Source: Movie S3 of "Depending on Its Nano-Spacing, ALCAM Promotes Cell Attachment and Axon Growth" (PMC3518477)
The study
The authors culture dissociated dorsal root ganglion (DRG) cells from embryonic day 9 chick embryos on substrates presenting the cell adhesion molecule ALCAM, and test how the spacing of ALCAM molecules affects neurons, their axons and growth cones (the sensory axon tips), and non-neuronal cells. On nanopatterns, the ALCAM extracellular domain is coupled to regularly spaced gold nanodots, and the glass between them is passivated with polyethylene glycol to prevent deposition of other proteins.

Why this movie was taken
It is one of five time-lapse movies of growth cones on different substrates (54, 70 and 86 nm ALCAM patterns, PLL/ALCAM-coated glass, PLL-coated glass). This one shows a growth cone on an 86 nm pattern, the widest spacing among the three filmed, after 1 day in culture. Single panel, phase contrast, 63× objective; no fluorescent marker, so grey levels report no specific molecule. One image every 10 s for 1 h (361 frames); playback 5 frames/s. No printed clock or scale bar.

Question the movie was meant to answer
How do the position, shape and protrusions of a growth cone change over time on ALCAM presented at this spacing?

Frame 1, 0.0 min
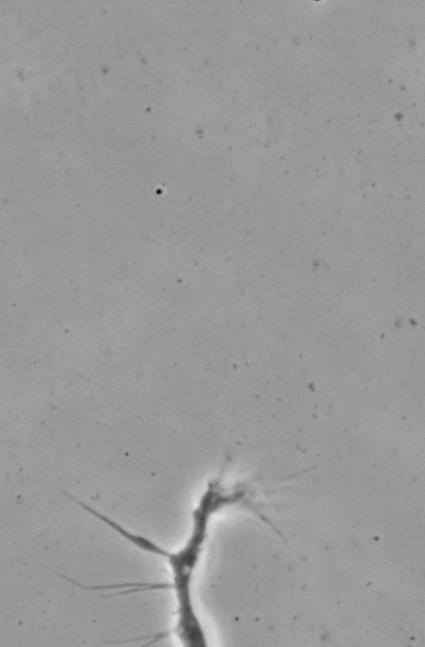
A sensory axon from a chick dorsal root ganglion is exploring a surface whose intended foothold is ALCAM, an immunoglobulin-family adhesion molecule that binds ALCAM and other partners on axons. In growth cones generally, actin polymerizes at the leading edge into filopodia and lamellipodial veils while myosin pulls the network rearward. Adhesions that couple this flow to the substrate turn it into traction, and microtubules then consolidate the advance. Here ALCAM sits on dots 86 nm apart with passivated glass between them, so the movie tests whether such sparse ligand can hold protrusions long enough for net advance, or whether they extend, fail to grip and withdraw.

At the start the growth cone is small and compact, not broadly spread: the axon bends near its end into a narrow tip bearing a tuft of fine filopodia. The bright phase halo along the shaft and tip suggests a thick, rounded profile, probably with limited close contact. Long filopodium-like processes also leave one side of the shaft; their straightness suggests tension between distal attachments and the axon, and the thickened one may be a nascent branch or a retraction remnant. The substrate ahead is still unoccupied. One frame cannot tell whether the tip is advancing.

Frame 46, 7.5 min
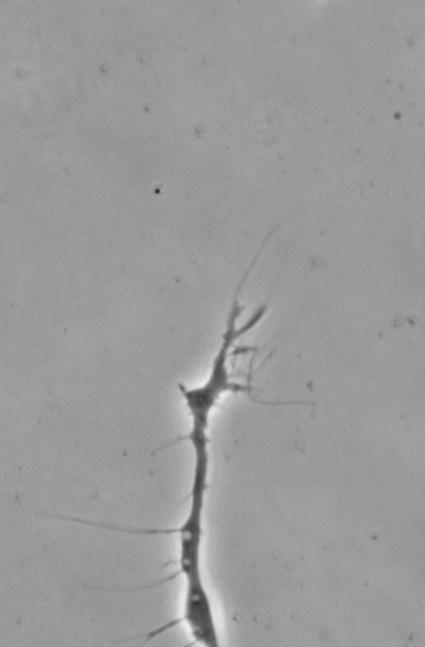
The growth cone switches from searching in place to fast advance, so this sparse pattern can support at least a burst of outgrowth. For almost 4 min the tip gained little ground while its filopodia turned over and swung around, some out of focus and so probably lifted off the substrate. From about 5 min it elongated quickly and forked; the left arm then shrank to a stub while the right became the leading process, carrying a long filopodium. Probably a few filopodia gripped long enough for traction and microtubule entry to favour that arm.

The thickened side process now looks like a nascent branch: it sprouted filopodia, briefly bore a small active tip, then thinned to a filament as the main tip took off. Competition for membrane and cytoskeleton could explain this, though the timing alone does not prove it. Its base moved little, so most new axon was added beyond it, and the former growth cone region consolidated into a narrow, straighter shaft.

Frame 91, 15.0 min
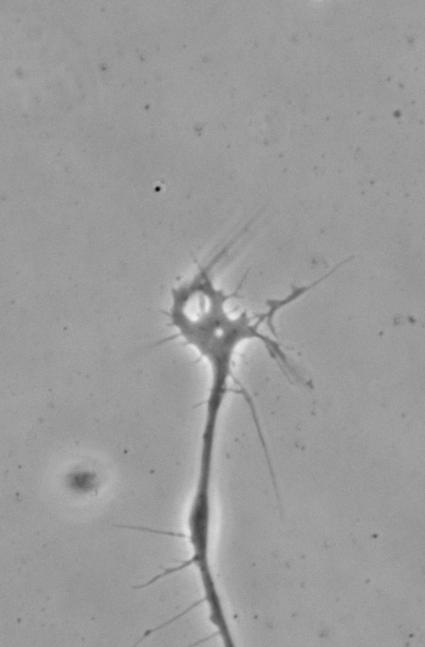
The growth cone changes from rapid elongation to spreading, so the 86 nm pattern permits a broad growth cone as well as a narrow one. The tip pushed on as a slim process with side filopodia until about 9.5 min, then drew back a little and regained no net ground. From about 11 min the end widened into a palm with filopodia in several directions, including backward. By 15 min two large bright windows open in it. At least the larger is a gap rather than a vacuole: from about 14 min a left arm curls forward, links to the front arm by a thin strand and closes the ring by 15 min. The small bright spots inside the palm are more likely vesicles or vacuoles.

Behind it, the old fork stub was absorbed and the bend straightened, consistent with the cone pulling on the axon. A swelling moved up the shaft until about 13 min, fastest at 10–11 min, then stalled; it may carry membrane and organelles forward. The shaft still kinks where side filaments attach, suggesting that they bear tension. Spreading shows contact, but not that ALCAM alone provides it.

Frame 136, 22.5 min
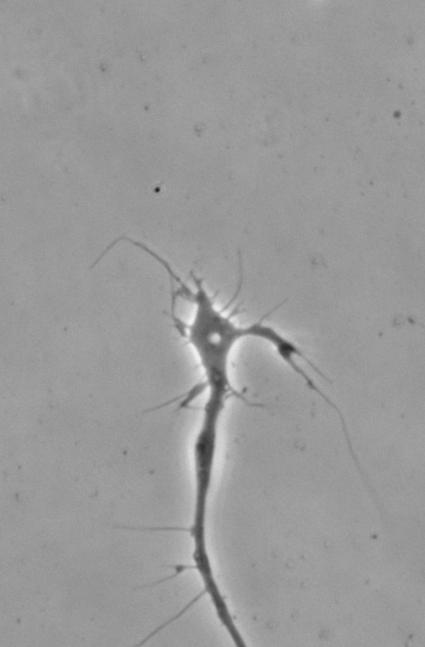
The growth cone has stalled without collapsing: over these 7.5 min its front gains no net ground while its protrusions extend, swing and withdraw on all sides. Actin assembly evidently continues, but few contacts seem to last long enough to pull the body forward. One left process sweeps backward through the medium, blurred, at about 16.3–16.7 min and is soon short again, as expected of a poorly attached protrusion. A second reaches far to the left at about 20.5–21 min and then shortens too. Whether sparse ALCAM causes this is untested here; growth cones on continuous substrates also pause.

The broad palm has shrunk to a narrow body. Its large left window reopens to the outside by 16 min as the enclosing arms part, and another gap forms between left-hand arms at about 20–22 min, as expected of spaces between protrusions. The persistent, enlarging central spot is more vacuole-like. By 22.5 min several right-hand filopodia have given way to one thick arm with a dense swelling, probably cytoplasm entering a candidate new leader.

The shaft swelling ends its stall: it travels forward, fastest from about 15.5 to 18.3 min, then nearly stops behind the cone. Since the front is not advancing, this transfer of axoplasm is not simply coupled to the tip.

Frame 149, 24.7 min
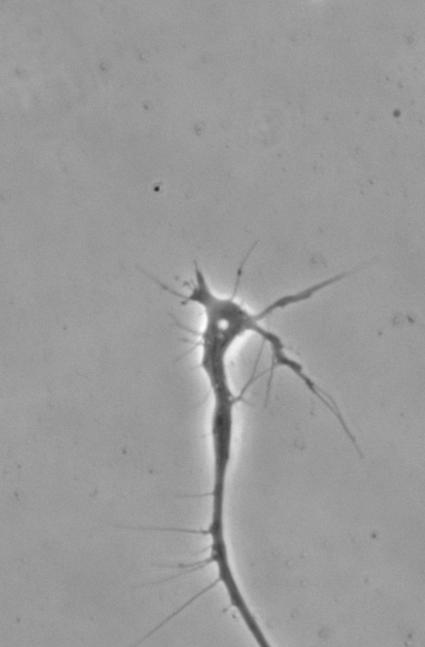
The growth cone is redistributing its candidate leader into two arms and starting to move again. The thick right arm shortens and loses its dense swelling by 23.7 min, becoming a spiky hub. From this hub two thickened arms spread apart by 24.3 min, so the arm I suggested might lead did not simply take over. Its long filopodium curves and shortens, and the long left process withdraws.

After the fork forms, the body and its persistent bright spot shift forward within about 40 s, with the shaft swelling following. This timing fits new arms gripping and pulling, although a push from the shaft cannot be excluded.

The shaft slides sideways against a stationary background, while the outer ends of at least two side filaments stay nearly fixed and the filaments lengthen. This supports distal anchoring. Because the shaft moves away from these anchors, they are not driving it; they probably resist pulling from elsewhere along the axon. Some contacts on this pattern therefore do hold load, though the ligand responsible is unknown.

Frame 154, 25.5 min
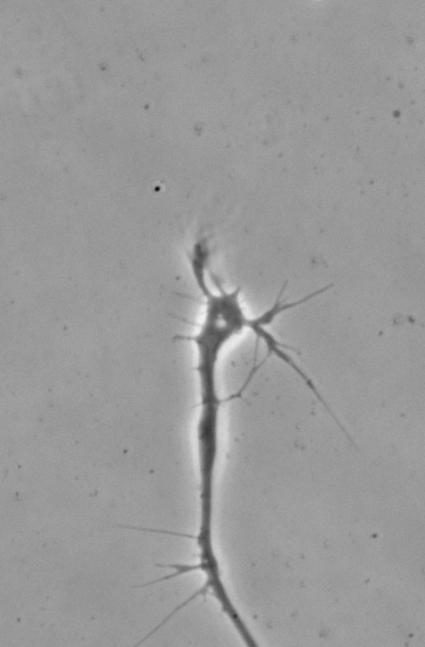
The growth cone shifts its exploration from the right side to the front, but the new leader grips poorly. A short stub at the front left lengthens into a tapered arm by about 25.2 min, then swings back toward the axon's line. Its filopodia-bearing tip is now blurred, so it has probably lifted off the pattern. The body barely advances.

On the right, the upper arm crumples toward its base between 25.0 and 25.2 min, probably because its contact failed, and then sends out fresh filopodia. The lower arm thins and straightens while its tip holds nearly still, suggesting it remains anchored and taut.

The shaft reverses its earlier sideways slide, with the largest step as the upper arm fails. It moves toward the side filaments, whose outer ends stay put as they shorten. Loss of rightward pull would let these stretched filaments draw the axon back, supporting my view that the arms had been pulling, although active filament contraction could contribute. A strand linking the shaft to the lower arm lengthens as the shaft leaves.

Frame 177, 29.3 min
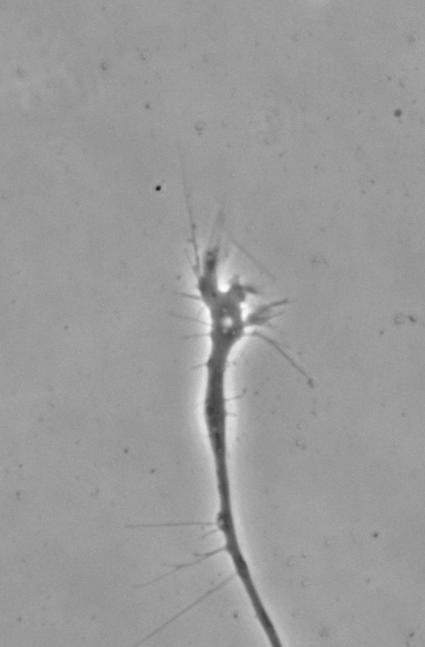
The growth cone is turning over its contacts without gaining ground. The poorly gripping front-left arm collapses to a stub by 26.2 min and is gone by 26.8 min. A replacement forms at the front by 27.3 min, reaches left by 28.0 min, then swings forward, blurred and probably lifted. By 29.3 min it is a thicker forward arm bearing a long filopodium, but the body and its bright spot have not advanced.

The lower right arm fails only distally: its outer filament withdraws by 28.7 min as far as a speck that has lain on the substrate since the start, and the filament's end stays there to 29.3 min. The speck may be a local foothold, in which case this grip need not involve patterned ALCAM.

Behind the cone, the shaft again slides away from the side filaments, whose outer ends largely hold. It moves most well behind the cone, even as the right arms shorten, which weakens my claim that those arms pull it. The bend opens, while the swelling and filament bases move toward the stalled cone and the shaft just behind it thickens, suggesting axonal shortening or forward push.

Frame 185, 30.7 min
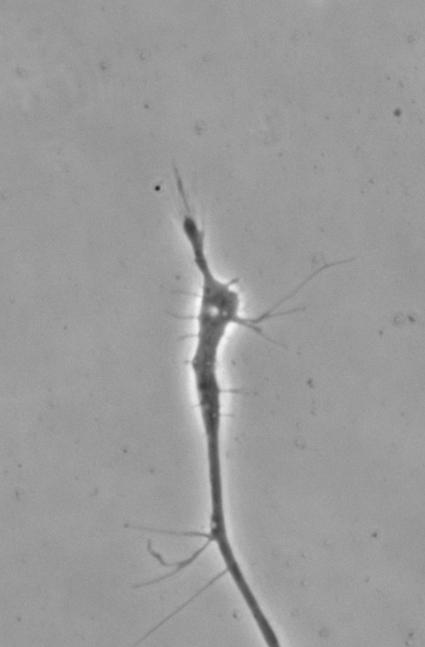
The growth cone breaks its stall as its body follows the front-left arm. The arm thins and lengthens until about 30.5 min, then gathers a dense tip, probably cytoplasm entering it. From about 29.8 min the body and its bright spot move steadily forward and left, and the shaft swelling follows after 30.0 min. That order fits an arm that now grips and pulls better than its predecessors, though push from behind remains possible.

On the right, a new thick arm appears by 30.0 min and is resorbed by 30.7 min, while neighbouring filopodia gather onto a shared stalk, one growing long and thin. The lower filament lets go of the substrate speck between 29.7 and 30.0 min, so that foothold was brief.

The shaft first springs back toward the side filaments, until 30.0 min, and its rear part then slides away again, so it kinks sharply where the filament bases converge. Their outer ends hold, again suggesting load-bearing anchors. A curled, apparently slack process sprouts there.

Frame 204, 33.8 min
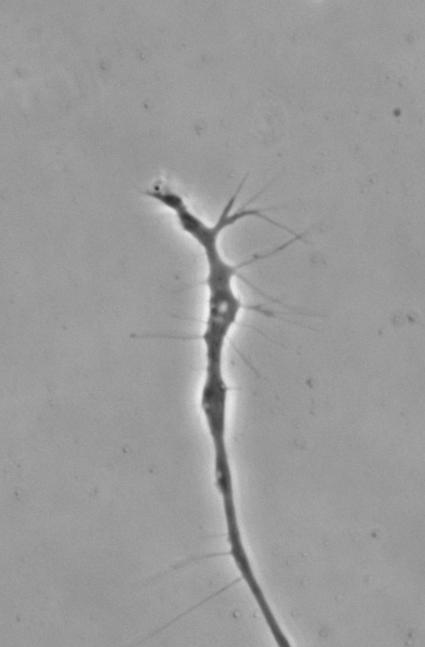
The growth cone advances by rebuilding its front arm rather than by carrying its old body forward. The leader is insecure at first: its dense tip withdraws by 31.7 min, so the body's step forward was not yet a lasting commitment to that arm. It re-extends by 32.3 min as a thin filament, then probably fills with cytoplasm. By 33.8 min it is a thick leftward tip, and a new fork at its base bears filopodia to the right. Meanwhile the old body and its bright spot stay in place as the body narrows, suggesting early consolidation into shaft.

A thick right-hand arm forms by 32.8 min, with fine strands near the front arm's curled process, then thins by 33.3 min.

At the shaft kink, the curled process withdraws and the upper side filament loses its distal hold, shortening steadily until about 32.8 min. The kink then opens and the shaft swings away, supporting tension in that filament. A small swelling travels forward from there, perhaps as cargo, while the larger one stays put.

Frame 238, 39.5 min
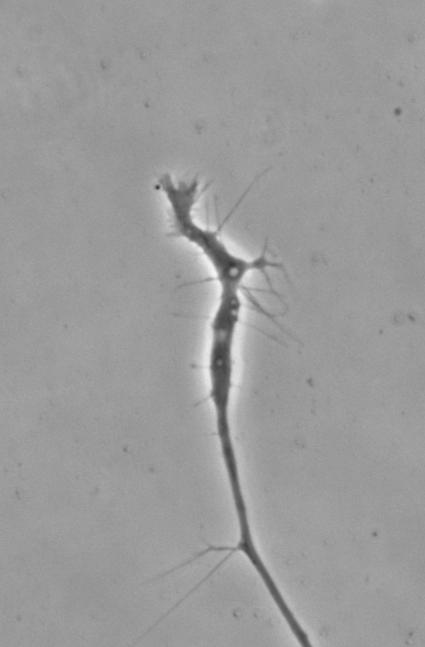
The growth cone stalls again and splits its effort between two fronts. The leftward tip draws back by 34.5 min, then repeatedly flares into short, ruffle-like protrusions and narrows. It is often blurred, so probably partly lifted, and by 39.5 min the front has gained almost no ground.

On the right, a long filopodium extends by 34.8 min and withdraws after about 36 min. By 36.7 min cytoplasm probably widens the fork's base, which becomes a thick, dense-tipped arm by 38.5 min. This shrinks to a spiky hub within a minute, leaving a bright round vacuole-like body at its base and a curved, probably slack filopodium below.

The old body's bright spot drifts rearward while the shaft swelling moves forward, and the two merge into one thick segment, consistent with axoplasm piling up behind a stalled front.

Farther back, the shaft wavers: it eases toward its side filaments until about 35.3 min and again near 37 min, then slides away by 38.5 min, with little net shift. The filaments' outer ends largely hold, their bases converge by 36.7 min and the kink re-forms, consistent with load-bearing tethers.

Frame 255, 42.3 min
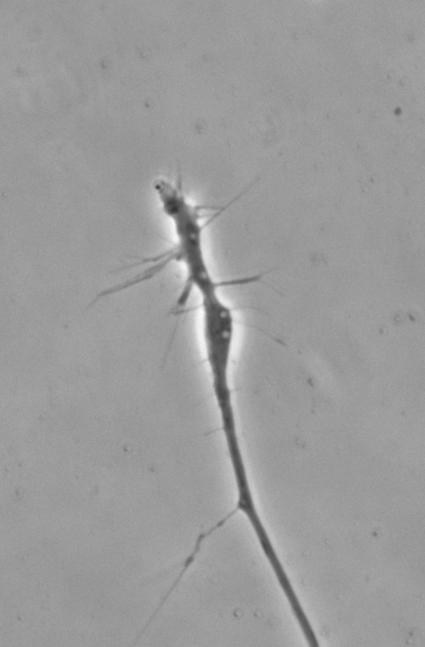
The growth cone abandons its two-front search and straightens, but does not advance. The right hub shrinks from 40.0 min and is gone by 41.0 min, and the segment behind the tip loses its bend. The bend partly returns at 41.3 min with a new thick right process, then straightens again as that process thins, so right-hand contacts probably pulled the cone sideways. The leftward tip flares, blurs and draws back, then returns to a stationary speck that fine filaments repeatedly reach, perhaps a foothold. By 42.3 min new processes leave both sides.

The piled-up axoplasm begins moving forward: a bright spot in the body shifts toward the tip, mainly at 40.5–41.0 min, and the rear of the swelling thins.

The upper side filament loses its distal hold, becomes beaded and probably merges with the lower one, whose outer end still holds. After 41.3 min their shared base moves rapidly forward while a small spike nearer the cone stays put, suggesting that the base slides along the shaft.

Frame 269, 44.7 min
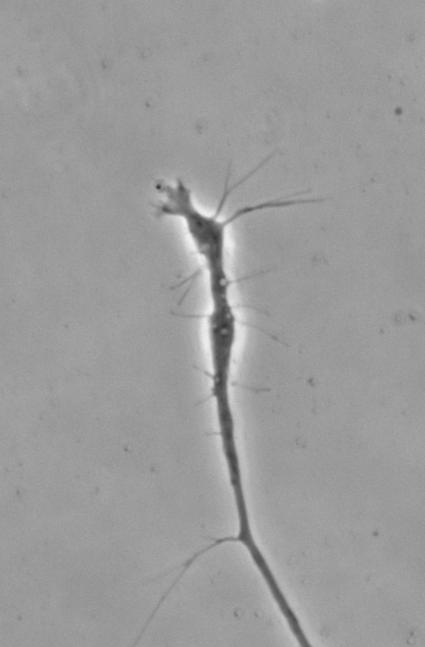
The growth cone still does not advance, but it moves its exploration from the left side to the right and begins to spread. The left processes merge or are replaced into one thick arm by 42.7 min, which withdraws by 43.5 min as the tip narrows to a taper touching the stationary speck. The tip then lets go and shortens by 44.3 min, so the speck is at best a brief foothold. Two right-hand processes lengthen from about 43.8 min, and the cone bends sharply at their base. By 44.7 min it is triangular, with stubby protrusions again near the speck, suggesting opposing pulls from left and right.

The forward movement of axoplasm I described has not continued: bright spots in the swelling make no net progress, while the swelling slims.

After 43.8 min the side filament's base moves back toward the cell body as the shaft swings toward it. Its outer end holds and the small spike nearer the cone barely moves, supporting a sliding attachment. The filament curves near its base, so that part is probably not taut.

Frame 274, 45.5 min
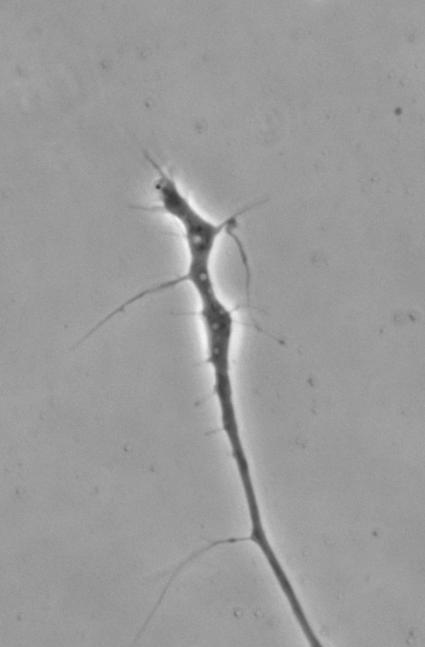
The growth cone loses its right-hand contacts and shifts toward the left, again without net advance. By 45.0 min the upper right process is gone and the long lower one has shortened, with a blurred tip. It then kinks sharply, and by 45.3 min its outer part trails backward beside the axon. This is what a process does when its grip fails and it goes slack. A short filopodium re-emerges from its base while a dense spot gathers at the bend, perhaps collapsed membrane and cytoskeleton.

On the left, filopodia at the neck give way to one long, thicker process by 45.3 min, and the neck moves steadily toward it. That fits a new leftward pull, added to the lost rightward one. The stubby front consolidates into a thick tip at the speck and sends a filopodium beyond it, so the speck is again a possible foothold.

Farther back, the shaft reverses and moves away from its side filament, mostly at 45.2–45.3 min. The filament's outer end holds, but its curve argues against high tension there.

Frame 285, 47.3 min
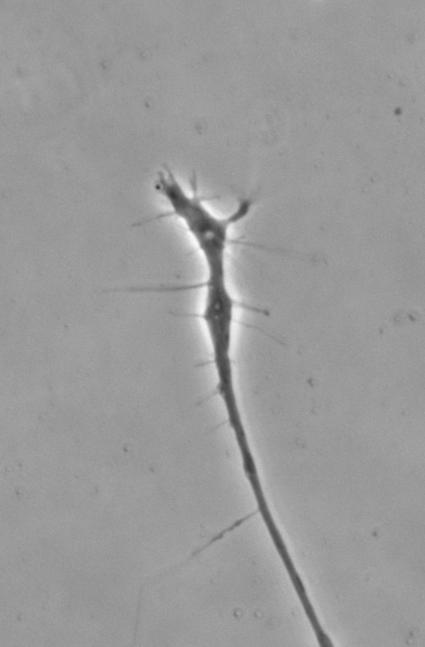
The growth cone renews its right-hand exploration but again cannot hold it, and the front gains no net ground. The collapsed process folds against the axon and is hard to find by about 46.3 min, probably resorbed. The filopodium at its base meanwhile lengthens, thickens and acquires a small veil-like tip by 46.7 min, then shrinks to a curled stub. The tip alternately tapers, flares and sprouts filopodia beside the stationary speck.

On the left, the long process swings and straightens, and a second appears by 46.2 min, then largely withdraws. Yet the neck moves steadily right while the long process remains extended, which weakens my earlier claim that it pulls the neck left.

Farther back, the side filament becomes sharply angled, its distal bend staying nearly fixed after 46.3 min, perhaps at an intermediate adhesion. Between 47.0 and 47.3 min its base jumps forward, its inner part straightens and the shaft kink opens, consistent with redistributed tension. A small swelling travels forward from near the kink, perhaps carrying cargo.

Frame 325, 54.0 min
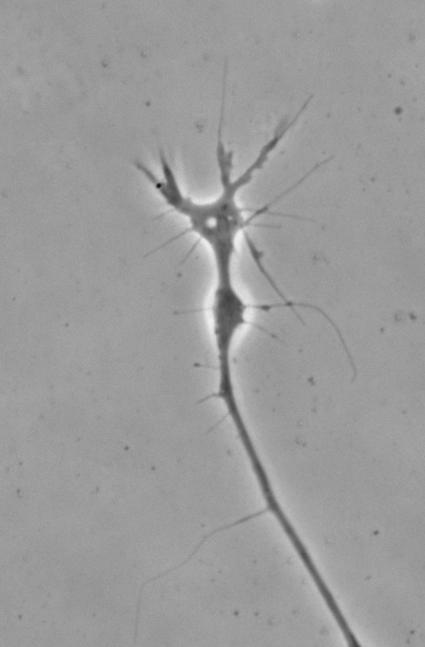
The growth cone rebuilds its right and front sides and spreads into a many-armed fan. Until about 50.7 min its contacts still fail: a left process lengthens by 49.5 min then disappears, the right process folds back, and the tip rounds into a blurred knob, probably partly lifted. By 51.8 min a cluster of filopodia erupts on the right, some joined by small veils. Cytoplasm then probably fills the forward-right arm, which by 54.0 min reaches well beyond the old front, while the body broadens into a hub but gains little ground. Two left arms persist at the stationary speck, and one now extends past it.

The axoplasmic swelling stays in place but becomes more compact. Material also leaves rearward: a small dense swelling forms behind it at about 48.3 min, passes the side filament's base by 48.8 min and runs toward the cell body, leaving view at about 50 min, as expected of retrograde transport or a displaced packet of axoplasm. The large swelling sends out a long filopodium by 50.7 min, whose later curve suggests little tension.

Farther back, the shaft slides away from the side filament and kinks at its base while the outer end holds, supporting a load-bearing inner segment despite the curve beyond.

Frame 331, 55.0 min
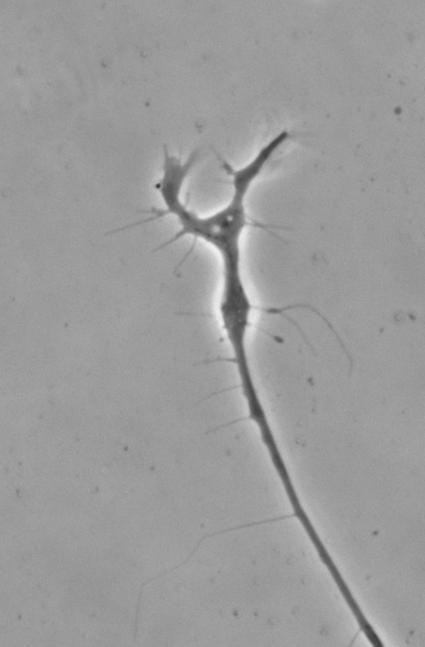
The growth cone loses its many-armed fan and condenses into a two-armed fork within a minute, so most of those arms lacked lasting grip. A left-hand arm swings across to meet the central front arm by 54.3 min, encloses a bright window, then collapses onto the body by 54.7 min. This directly supports gaps between joining arms as the origin of such windows. The forward-right arm shortens and thickens, probably as its cytoplasm condenses. The left arm spreads beside the speck, partly blurred and so probably lifted; the body does not advance.

The lower right process appears to slide back along the neck and join the swelling's long process, like a zippering contact.

Behind the cone, the shaft jumps away from its side filament at 54.5–54.7 min and its forward bend opens. Short spikes lengthen as their bases move while their outer ends hold, suggesting anchored tethers stretched passively. Because the shaft shifts even far back, probably tension from farther back toward the cell body contributes.

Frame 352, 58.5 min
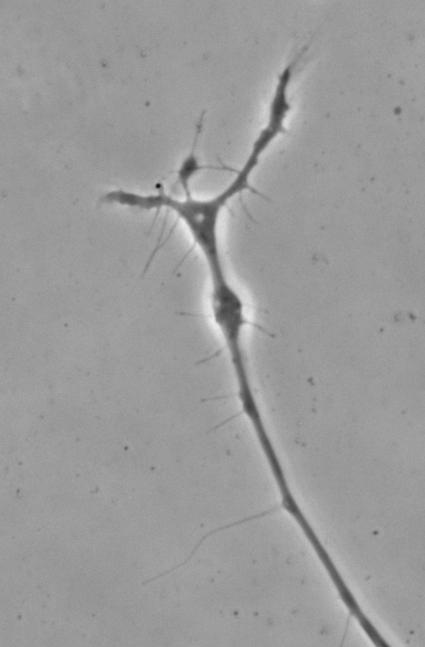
The growth cone resumes elongation, mainly through its forward-right arm, while its left side again changes leader. The right arm gathers its cytoplasm into a dense tip on a thin stalk by 56.7 min, makes no net gain until about 57.2 min, then lengthens rapidly for about a minute. The body first slips slightly back, then moves forward and left as both arms extend, consistent with renewed pulling from the front.

The left arm shrinks and re-expands beside the speck. By 58.0 min a filopodium beyond it outgrows the older tip, then thickens within 30 s, probably as cytoplasm enters. The older tip condenses to a knob, still linked by a strand to the right arm.

The axoplasmic swelling rounds up without advancing, and its long curved process withdraws. At about 56.8–58.3 min small dense swellings run rearward along the shaft past the side filament, so material moves toward the cell body even as the front extends. The filament loses its outermost segment by about 57.3 min, yet its remaining end stays at the former bend while the shaft swings toward it and then away again. That bend was therefore probably an intermediate adhesion, now serving as the outer anchor.

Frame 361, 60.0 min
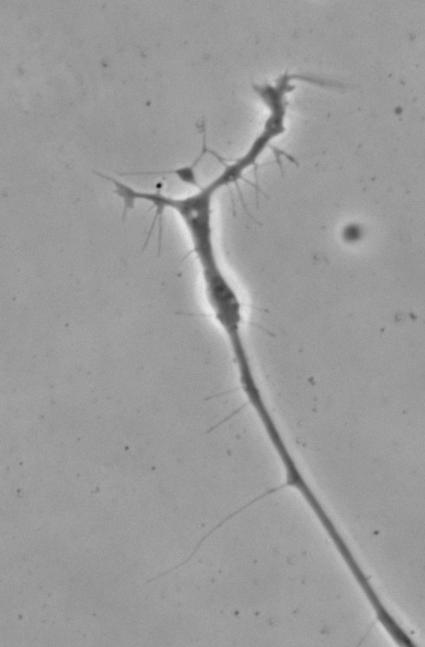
The growth cone ends the hour searching rather than committing: the renewed elongation I described was brief. The right arm stops gaining ground, then shortens and bends as its tip flares into filopodia, the longest blurred and so probably lifted. The left arm extends by 59.3 min, curls back within about 10 s, then re-forms as a thin arm with a small veil, again suggesting weak distal grip.

Between them, the condensed knob loses its strand to the right arm, but its upper filopodium joins the arm by 59.3 min. The knob then sends a filopodium leftward past the speck, so even this thinly connected remnant retains active protrusion.

Axoplasm now moves forward: the rounded swelling lengthens into the neck, which thickens. After 59.3 min the side filament's base moves forward, and the rear shaft slides away from its tethers, whose outer ends largely hold. Without matching frontal advance, push or axonal shortening seems likelier than pulling by the tip. Protrusive activity persists, then, but comparison with closer spacings is needed to implicate ligand density.

